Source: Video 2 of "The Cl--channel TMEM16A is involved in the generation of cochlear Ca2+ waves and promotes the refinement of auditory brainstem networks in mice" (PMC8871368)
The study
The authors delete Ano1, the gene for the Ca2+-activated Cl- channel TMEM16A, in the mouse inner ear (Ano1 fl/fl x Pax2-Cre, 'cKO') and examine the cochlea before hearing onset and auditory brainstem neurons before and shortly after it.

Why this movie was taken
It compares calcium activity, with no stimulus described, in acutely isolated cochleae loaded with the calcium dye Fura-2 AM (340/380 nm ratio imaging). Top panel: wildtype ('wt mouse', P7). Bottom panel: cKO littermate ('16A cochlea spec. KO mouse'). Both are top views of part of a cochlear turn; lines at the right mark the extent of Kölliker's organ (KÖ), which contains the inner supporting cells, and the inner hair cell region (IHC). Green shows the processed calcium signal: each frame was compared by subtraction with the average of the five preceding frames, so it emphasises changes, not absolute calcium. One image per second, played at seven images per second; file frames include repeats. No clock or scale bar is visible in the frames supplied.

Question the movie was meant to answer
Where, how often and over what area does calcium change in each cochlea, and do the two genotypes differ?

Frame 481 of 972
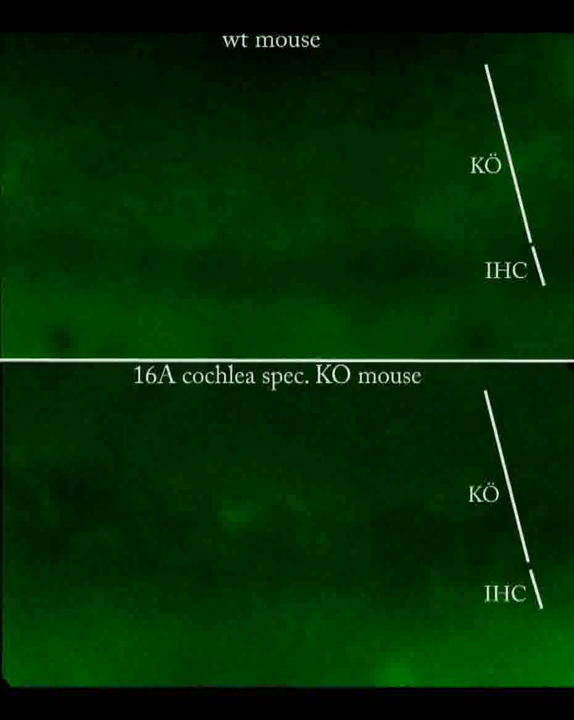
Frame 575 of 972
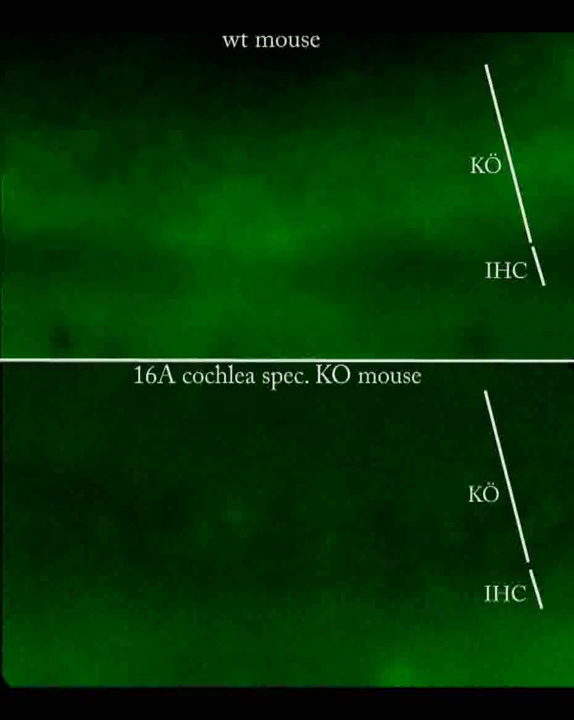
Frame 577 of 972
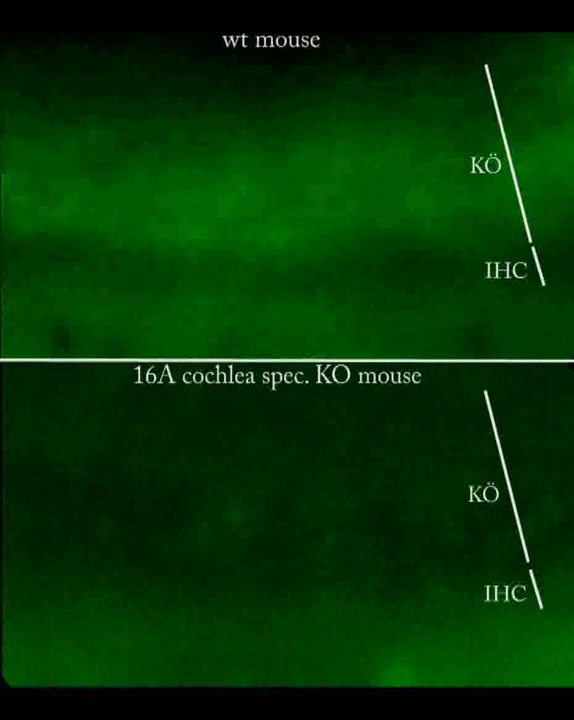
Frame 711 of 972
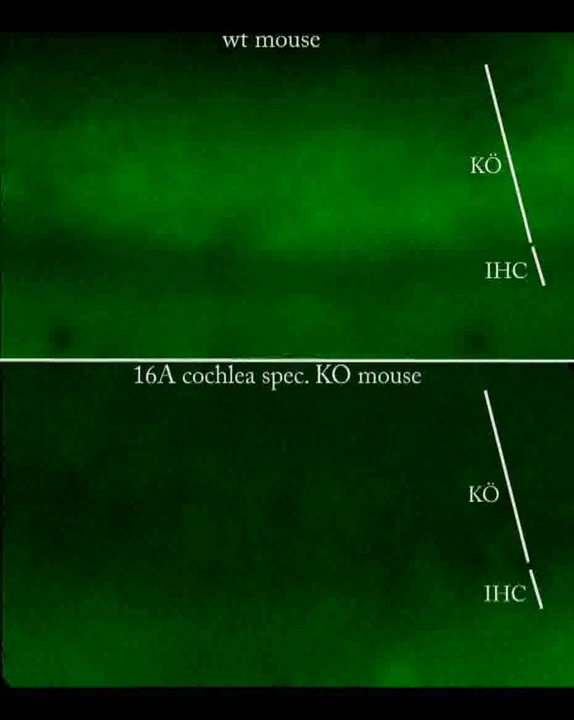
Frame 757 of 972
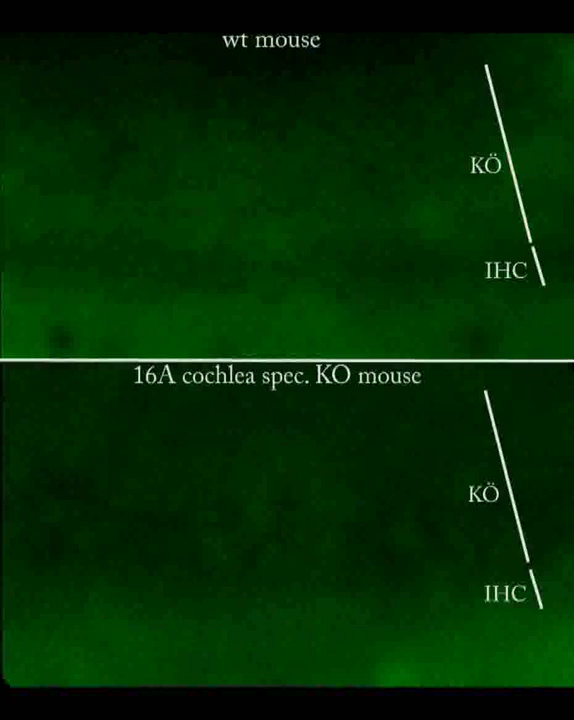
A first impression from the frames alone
Broad band fills in about one recorded image, after slower local growth. Seen: at frame 575 activity is centred on a midway patch with weak arms; at 577 a broad band runs along and deeper into Kölliker's organ. A similar jump occurs between 839 and 847 after a slow front. In several waves both ends brighten before or with the middle. Known: ATP relay between supporting cells is slow. Inference: a fast electrical or gap-junction signal, many simultaneous starts, or tissue movement from shrinkage must add to relay. If electrical, TMEM16A could aid spread by depolarizing the coupled cells; if mechanical, part of the genotype difference in area would be movement rather than calcium.

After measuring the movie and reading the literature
Calcium patches fill a strip within seconds
In one normal mouse cochlea, all seven calcium waves filled most of the imaged strip in about one to two recorded images, usually with more than one early site, but the cause is untested here and a 2026 paper already describes a fast TMEM16A-dependent signal that sets off such near-simultaneous waves.

What cannot be tested comes first. The movie has no scale, an uncertain image cadence, no separate excitation channels and no drug treatment, so the cause of fast filling is untested here. All counts come from one wildtype cochlea.

Before hearing begins, supporting cells of Kölliker's organ release ATP and pass calcium signals to neighbours. The first reader noticed that a broad band seems to appear in about one image after slow local growth, and argued that slow relay alone cannot explain it.

Fast filling is real: in 7 of 7 waves the active area rises from 20% to 80% in 2-8 file frames, about one to two images, and in 6 of 7 the largest step is not a compression refresh. The exception is the reader's second example, 845->847. A clear slow patch comes first in 3 of 7. The named step, 575->577, is the largest in mean brightness and at a high threshold, but at a low threshold 98% of the strip was already active.

My preferred account, at about even odds, is merging of several starts. Both ends lead the middle in 5 of 7 waves and separate foci appear in 3 of 7. In wave 5, using an inferred scale, each front need cover only 30-50 µm in one or two seconds, within about twofold of 22 ± 8 µm/s in live mice. Against this, wave 2 filled from 30% to 82% in one off-refresh step, each wave is nearly separable in space and time, and mouse explant waves of this age have been reported smaller and slower. A shared fast trigger, or scattered light, would explain these better. Hair-cell rows did not shift; local movement inside Kölliker's organ and defocus remain open.

A fast trigger is already in print. A 2026 paper, which I opened, reports 70.6 µm/s calcium 'lightning' that sets off near-simultaneous waves, needs T-type channels, Ano1 and connexin 26, and vanishes in Ano1 knockouts. That is essentially the reader's electrical hypothesis in the same tissue. This movie resolves no narrow stripe and neither confirms nor refutes it.

The source paper's Figure 1E shows local activity at 0 s and a full band at 2 s but does not measure or discuss it. Video 1, a volume signal, repeats one-image spread in only 1 of 9 events. The knockout panel shows no broad band, but compression prevents comparing speed.

Verdict: fast filling confirmed in one cochlea, the one-image claim overstated, mechanism untested, and the interesting explanation already published.

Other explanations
1. Fast TMEM16A/T-type/connexin-26 electrical trigger ('Ca2+ lightning'), about 30% as a needed addition, and compatible with the best account as what synchronises the starts. For: 70.6 ± 4.6 µm/s, followed by simultaneous waves, lost in Ano1 cKO; the one-step filling of wave 2. Against: published form is a narrow (25 µm), dim stripe; here the band is broad and bright and no stripe is resolved. Untested here.
2. Compression, sampling and widefield scatter alone, about 13%. For: refresh every 12.41 frames inflates 845->847; progressive block refinement; high rank-1 share. Against: the largest area step is off-refresh in 6 of 7 waves and tissue-shaped.
3. Tissue movement, about 7%. For: volume events occur in this tissue (Video 1), and whole-field registration gave up to 0.4 px at peaks against 0.1 px in quiet pairs. Against: hair-cell rows shift at most 0.15 px, as in quiet pairs; an imposed 2 px shift was detected as 1.6 px. Registration is dominated by structure outside Kölliker's organ, so local movement inside it, and defocus, are not excluded; correlation with the quiet reference fell at peaks (0.52-0.61 whole field), as brightening alone would also do.
4. Band produced by five-frame subtraction: disfavoured. Fixed pattern persists (r = 0.95) and no undershoot follows waves, whereas simulated subtraction of the same trace swings to -24. That the panels are undifferenced is an inference.

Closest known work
Nearest: PMC13402436 (opened; 2026): rat and mouse explants P4-P7; 'Ca2+ lightning' at 70.6 µm/s along inner supporting cells triggers near-simultaneous waves over the cochlea, depends on T-type channels, Ano1 and Cx26, and is lost in Ano1 cKO. Same tissue, age, gene and hypothesis. Differs: narrow dim stripe, confocal at 2 frames/s. Left as new: only that here a broad bright band, without a resolved stripe, fills after a slow patch in 3 of 7 waves of one cochlea; this may be a resolution difference.
PMC11695946 (opened): in vivo mouse; wave speed 22 ± 8 µm/s, inner hair cell spread 61 ± 38 µm/s.
PMC6262317 (opened): P6-P7 mouse explant waves of about 700-1000 µm2 growing at 78-132 µm2/s; smaller and slower, which counts against calling the present filling ordinary.
PMC13237392 (opened): review; explant waves may be enlarged by dissection, TMEM16A's role in waves disputed.
PMC7015667 (opened), PMC3408374, PMC6484507, PMC6077211: opened by keyword; no comparable sudden filling in the passages read.

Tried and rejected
Fixing the image cadence by phase folding: only the refresh period stood out. Measuring fast spread in the cKO panel: invalid, updated only at refreshes. A single speed from half-rise slopes: rejected, arrival curves are U-shaped in 5 of 7 waves. In-plane displacement of hair-cell rows: not found. The claim that 575->577 is when the band is first recruited: fails at a low threshold, holds at a high one. My earlier statement that several Video 1 events repeat the fast spread: corrected to 1 of 9. The original file could not be found to read its frame rate.

